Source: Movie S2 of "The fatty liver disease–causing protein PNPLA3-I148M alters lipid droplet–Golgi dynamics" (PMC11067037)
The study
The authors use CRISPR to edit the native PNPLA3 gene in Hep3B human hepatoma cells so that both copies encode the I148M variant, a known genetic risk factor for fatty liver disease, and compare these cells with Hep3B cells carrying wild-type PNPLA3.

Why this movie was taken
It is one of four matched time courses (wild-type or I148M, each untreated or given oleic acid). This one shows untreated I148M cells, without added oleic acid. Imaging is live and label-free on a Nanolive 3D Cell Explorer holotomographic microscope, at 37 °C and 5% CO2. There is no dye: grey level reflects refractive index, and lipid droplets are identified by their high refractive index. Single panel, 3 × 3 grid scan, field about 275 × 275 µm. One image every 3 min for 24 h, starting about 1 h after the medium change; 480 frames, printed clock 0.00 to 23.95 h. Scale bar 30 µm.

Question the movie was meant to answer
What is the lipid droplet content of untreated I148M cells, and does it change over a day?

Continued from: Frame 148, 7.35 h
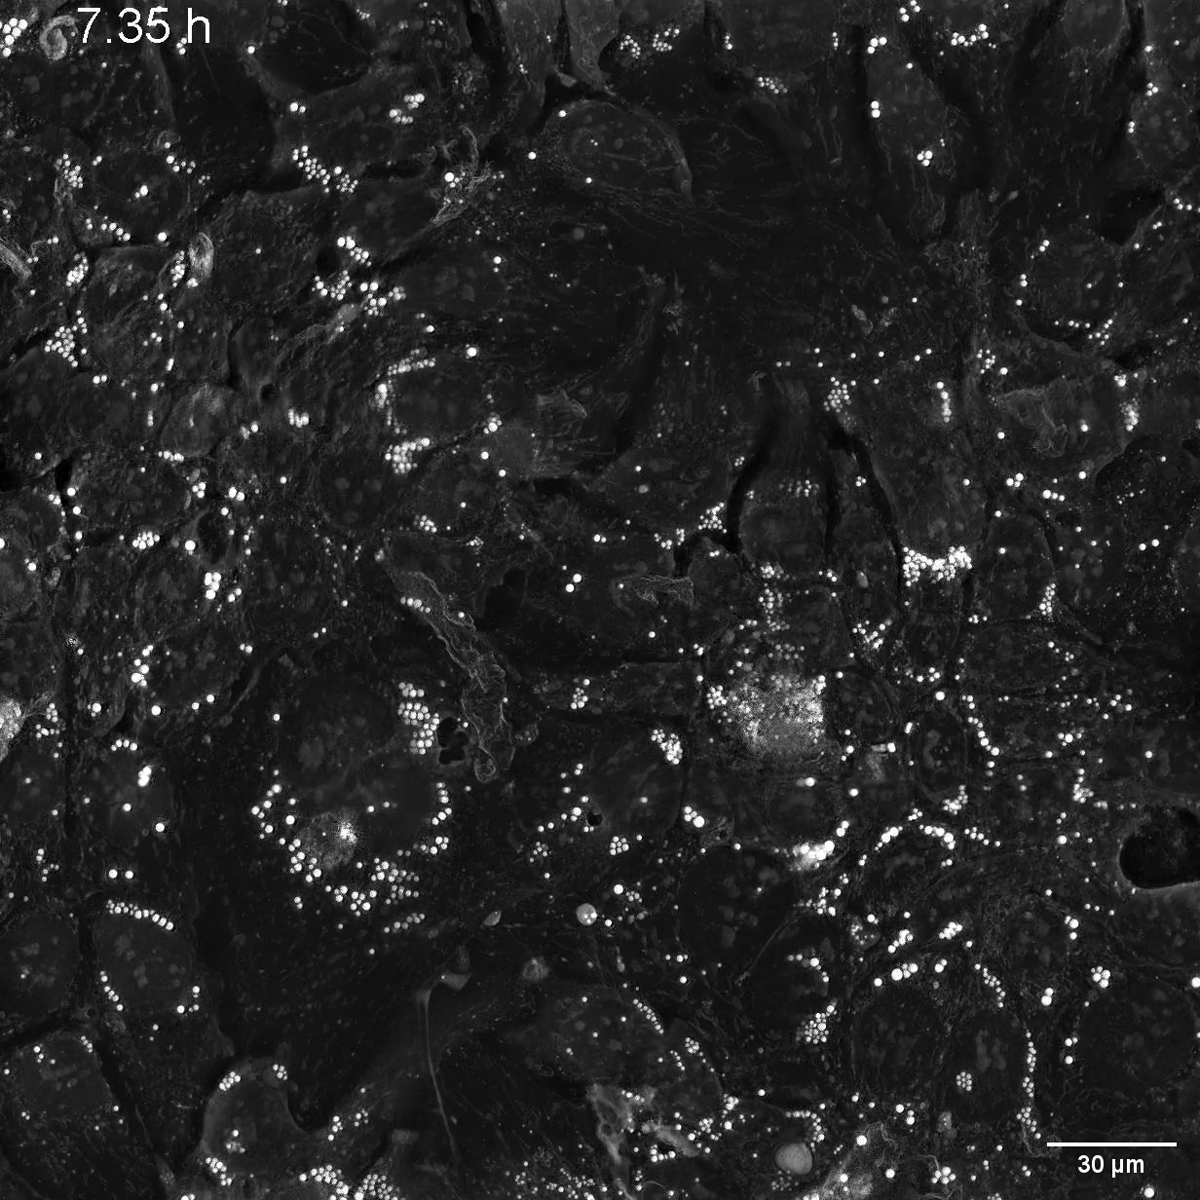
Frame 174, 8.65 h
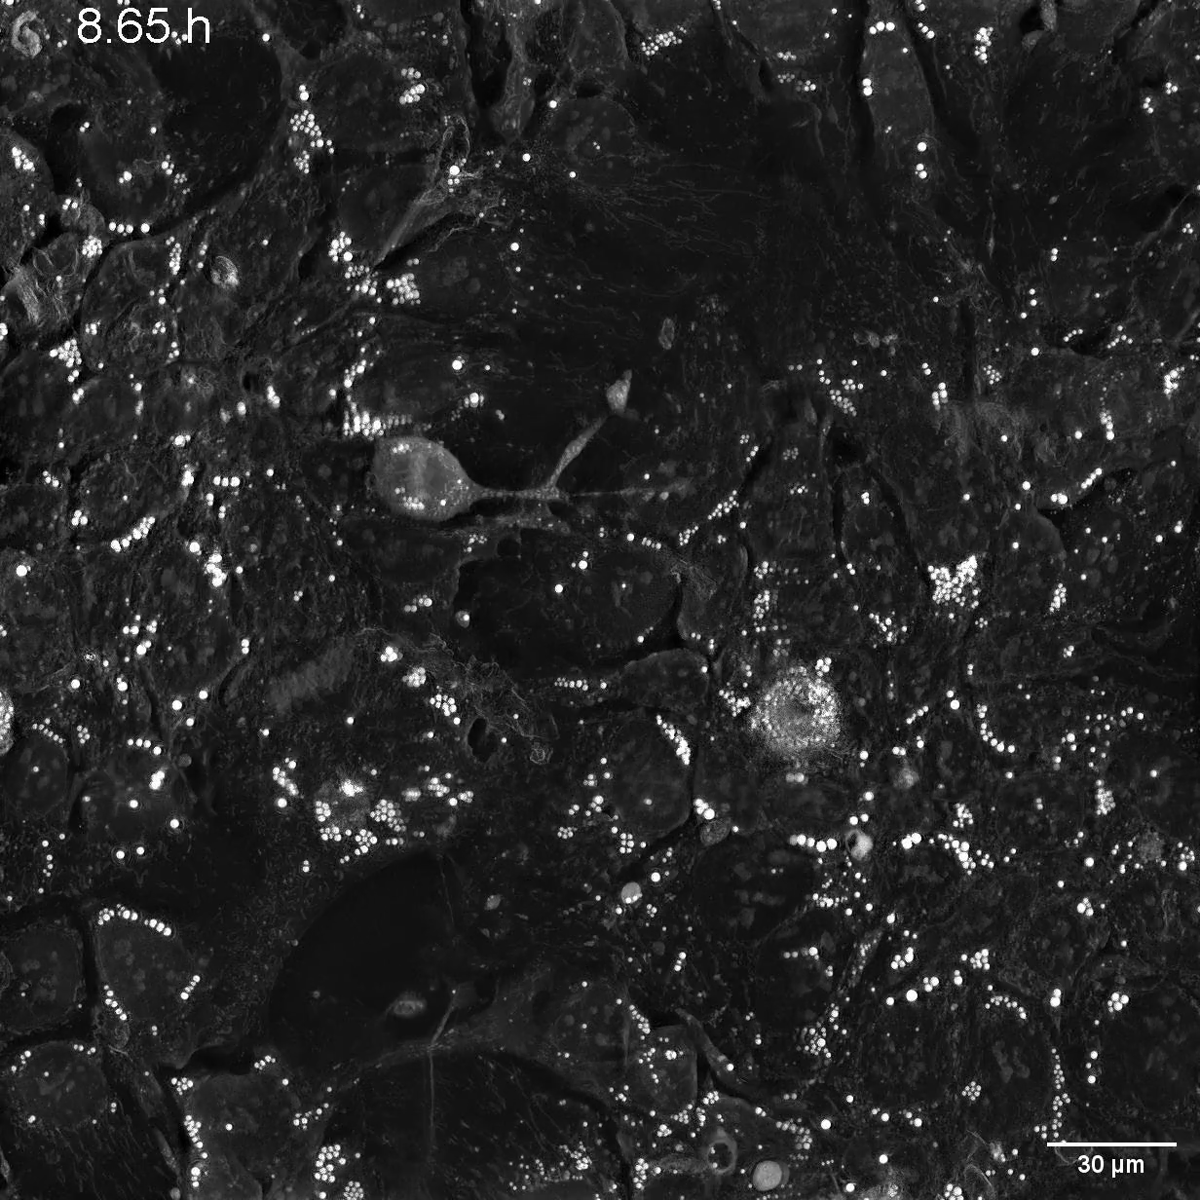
The I148M cells divide again, and two more neighbours prepare to. At the right edge, just above the old cavity, a cell shows a central band by about 7.55 h, is furrowed by 7.95 h and is two daughters by 8.05 h. The visible one spreads by 8.3 h with its droplets, which are shared out, not consumed.

A thin central cell draws in from about 8.0 h; by 8.45 h it is a thick body with narrowing arms and a faint band, probably its metaphase plate, and by 8.65 h nearly round. The speed fits mitotic rounding, with attached arms left as tethers, though it has not yet cleaved.

In the large cell, both rounded clear areas and their dividing boundary are gone by about 7.85 h, and droplets enter the formerly excluded region. A single broad, dense bar forms above it by about 8.35 h. Together these suggest that two nuclei broke down in step and pooled their chromosomes on one plate, as in a binucleate, probably polyploid cell. The granular body with the bright patch outlasts the breakdown as a sphere about 15 µm across, so it is not part of either nucleus. A low-index gap opens beneath the cell.

The granular cell also compacts, with no clear fate. Droplets stay separate and plentiful, without a clear net change.

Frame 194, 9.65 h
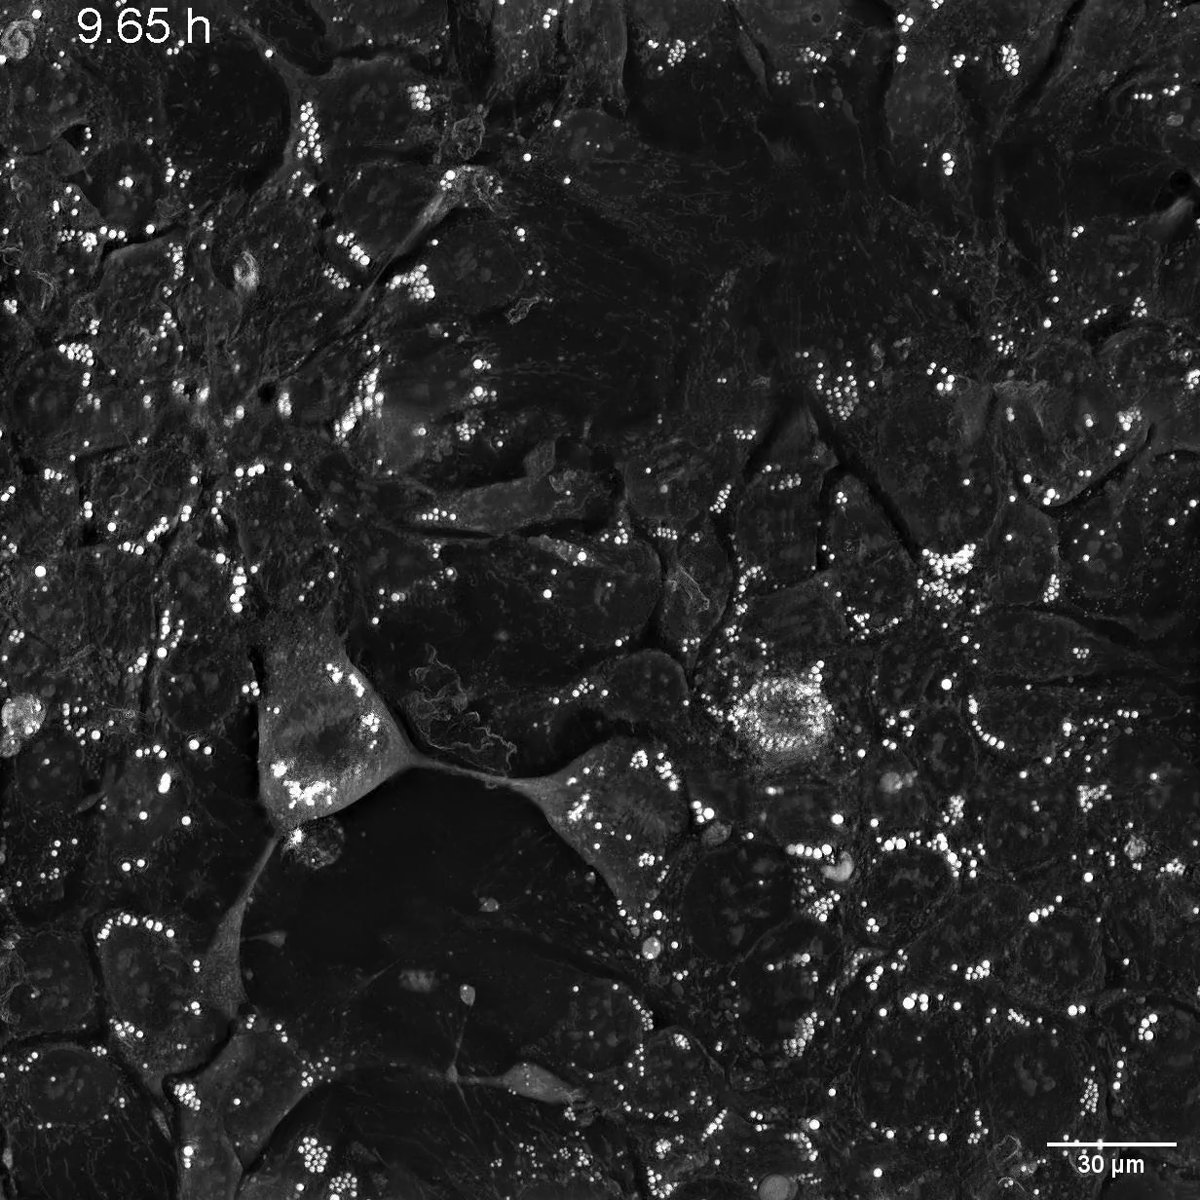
The I148M cells complete one division, while the large cell rounds late and still has not divided. The central cell lengthens at 8.8 h and is two daughters by 9.0 h, confirming mitosis and making its faint band probably the metaphase plate. Both daughters flatten within minutes; one stretches into a thin spindle shape along its old arm, which probably served as a guide for re-adhesion. Each keeps some droplets.

The large cell keeps its broad plate-like bar beyond 9.3 h, then draws in quickly by 9.65 h, leaving taut tethers and widening the bare area. Its plate has already lasted about 1.3 h without cleavage, against about 0.9 h in the first cell to divide. That suggests a slow mitosis, perhaps because more chromosomes must align. Its droplets line the cortex around a clear central zone, probably excluded by the spindle. As it retracts, the granular body that lay over or inside it appears at its lower margin from about 9.1 h, carrying its bright patch. The tethered neighbour also thickens, either pulled or beginning to round up itself.

Droplets crowd here because the cell contracts; net fat shows no clear change.

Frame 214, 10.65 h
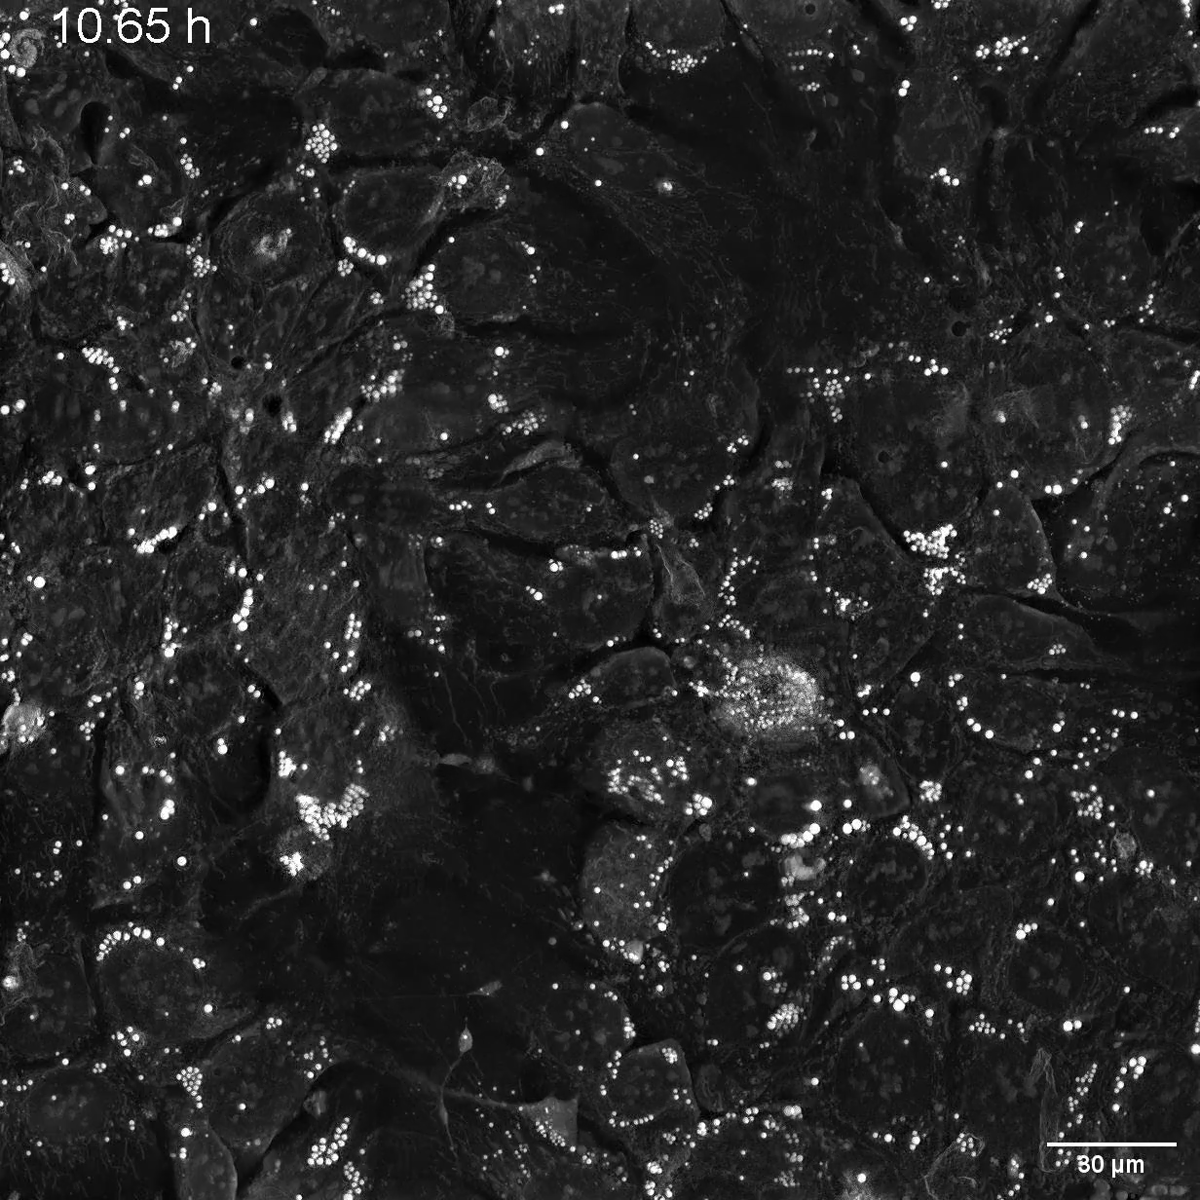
The I148M cells complete two more divisions side by side. The large cell elongates at 9.8 h, with paired bands flanking a clear midzone that are probably separating chromosomes, and by 10.0 h a deep furrow leaves two daughters on a narrow bridge. Its long plate stage therefore ended in a two-way division, so any checkpoint delay was resolved. The tethered neighbour shows a central band by about 9.8 h, probably its metaphase plate, is furrowed by 10.05 h and is two cells by 10.15 h.

The large cell's daughters flatten by 10.5 h, and the lower one spreads a thin sheet into the bare area, probably by actin-driven protrusion. The tether thins, beads and is reduced to a remnant. The neighbour's daughters remain more compact.

The lower large daughter inherits most of the visible droplets, which gather into one cluster as it spreads. A second, lower bright patch belongs to the granular body, which stays at the margin as a separate round object and does not take part in the division. The unequal share is of existing fat; net content shows no clear change.

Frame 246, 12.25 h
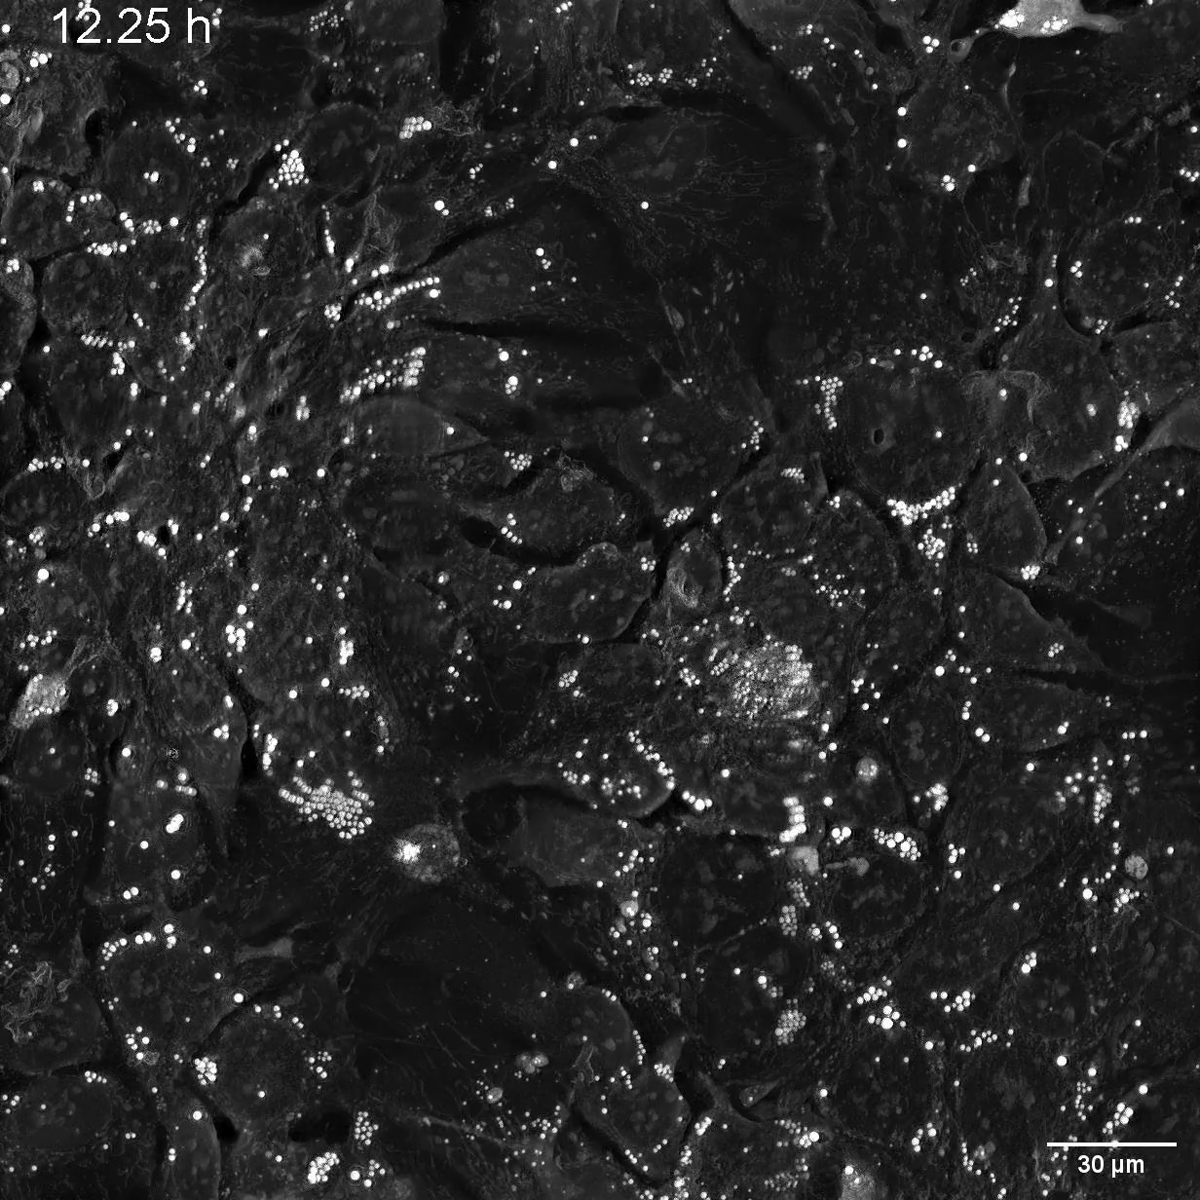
The I148M cells finish re-spreading after division, and the small round body moves along the margin carrying its own bright, probably fatty, patch. About 15 µm across, it crosses beneath or over the large daughter's droplet cluster between about 10.85 and 11.2 h and stands clear of it by 11.5 h. Its tight patch shifts from side to side within it, so the body probably rolls, like a loosely attached rounded cell or a large fragment. It neither spreads nor divides. Its granular, unspread state has lasted since the start of the movie, when it lay over or inside the large cell, which fits cell remains better than a healthy cell.

The daughter's main cluster loosens into a patch of separate droplets, with no sign of fusion. The neighbour's daughters, previously compact, now flatten, one reaching into the bare area, probably by actin-driven protrusion; their droplets disperse as they spread. At the top edge, a cell turns compact and high in index by about 11.7 h, through mitotic rounding or retraction, and starts to flatten with side arms by 12.25 h. Droplets remain plentiful, without a clear net change.

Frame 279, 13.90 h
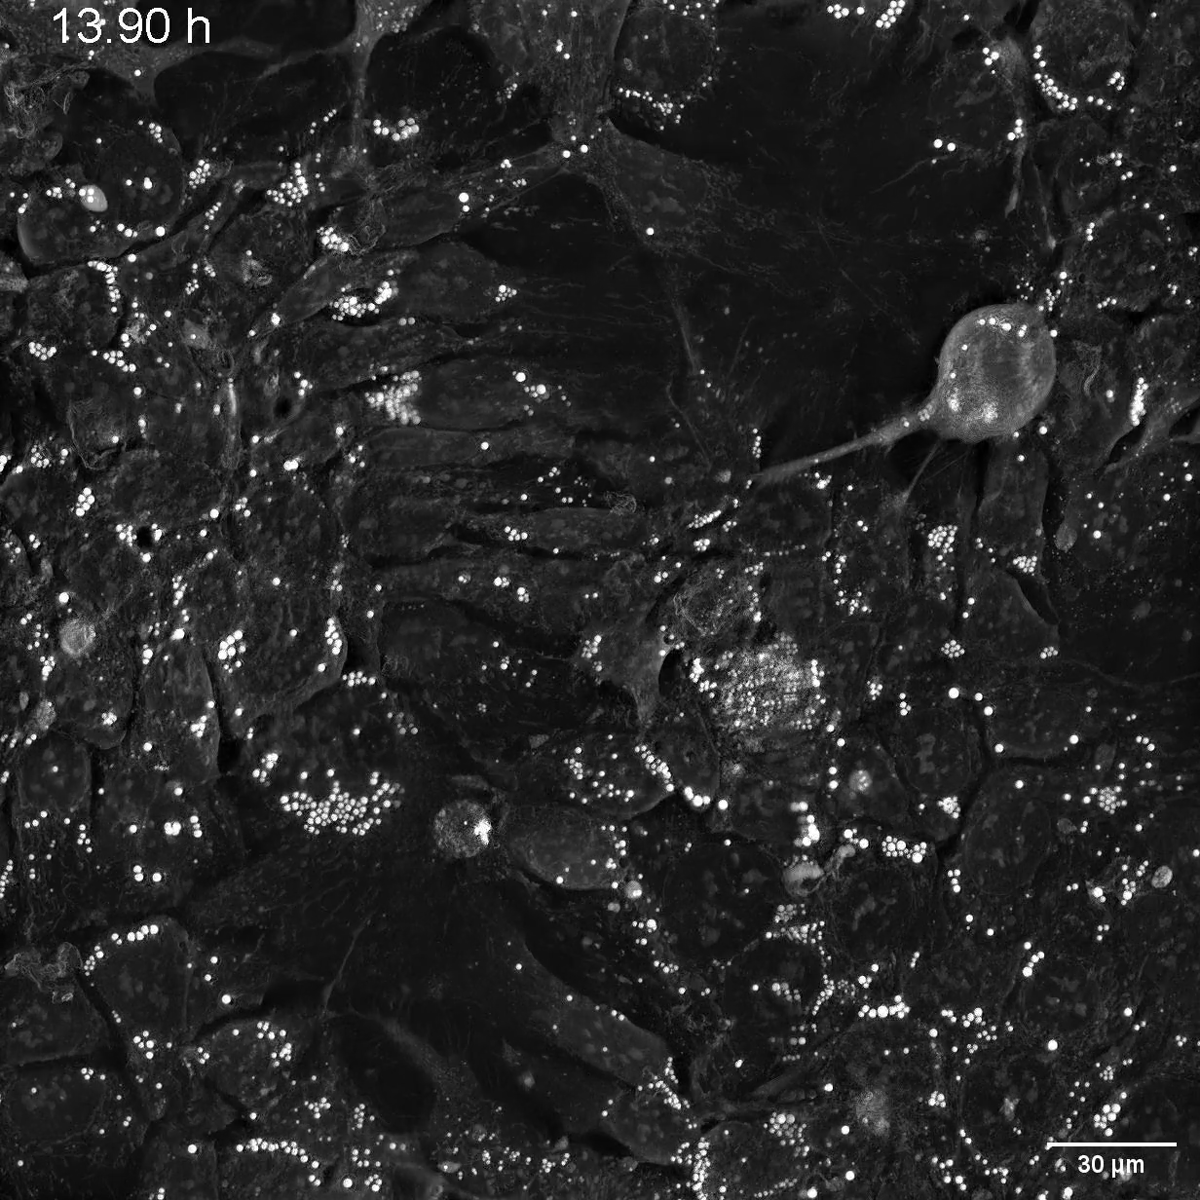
The I148M cells put two more members through mitosis. The one beside the lower bare area thickens by 12.8 h, is two-lobed by 13.1 h and two bridged daughters by 13.35 h; both have flattened into the sheet by 13.6 h.

A second large cell loses its nucleus-like outline by 13.1 h, probably as the envelope breaks down. A central band, probably the metaphase plate, shows by about 13.15 h while it is still spread. It draws into a thick spindle shape by 13.35 h and is nearly round by 13.9 h, uncleaved and held by a long retraction fibre. As in the earlier large cell, the chromosomes seem to align before adhesions fully release. Its compact droplet arc breaks up and disperses toward the cortex, probably displaced by rounding and the spindle, not consumed.

The bare area grows in two steps: a thin, broad cell at the top edge retracts into branched tethers between about 12.75 and 13.1 h, and then the large cell withdraws. The rolling body moves up against a daughter without spreading. Beside the granular cell, another cell contracts into an angular shape, fate unclear. Droplets stay separate, and net fat shows no clear change.

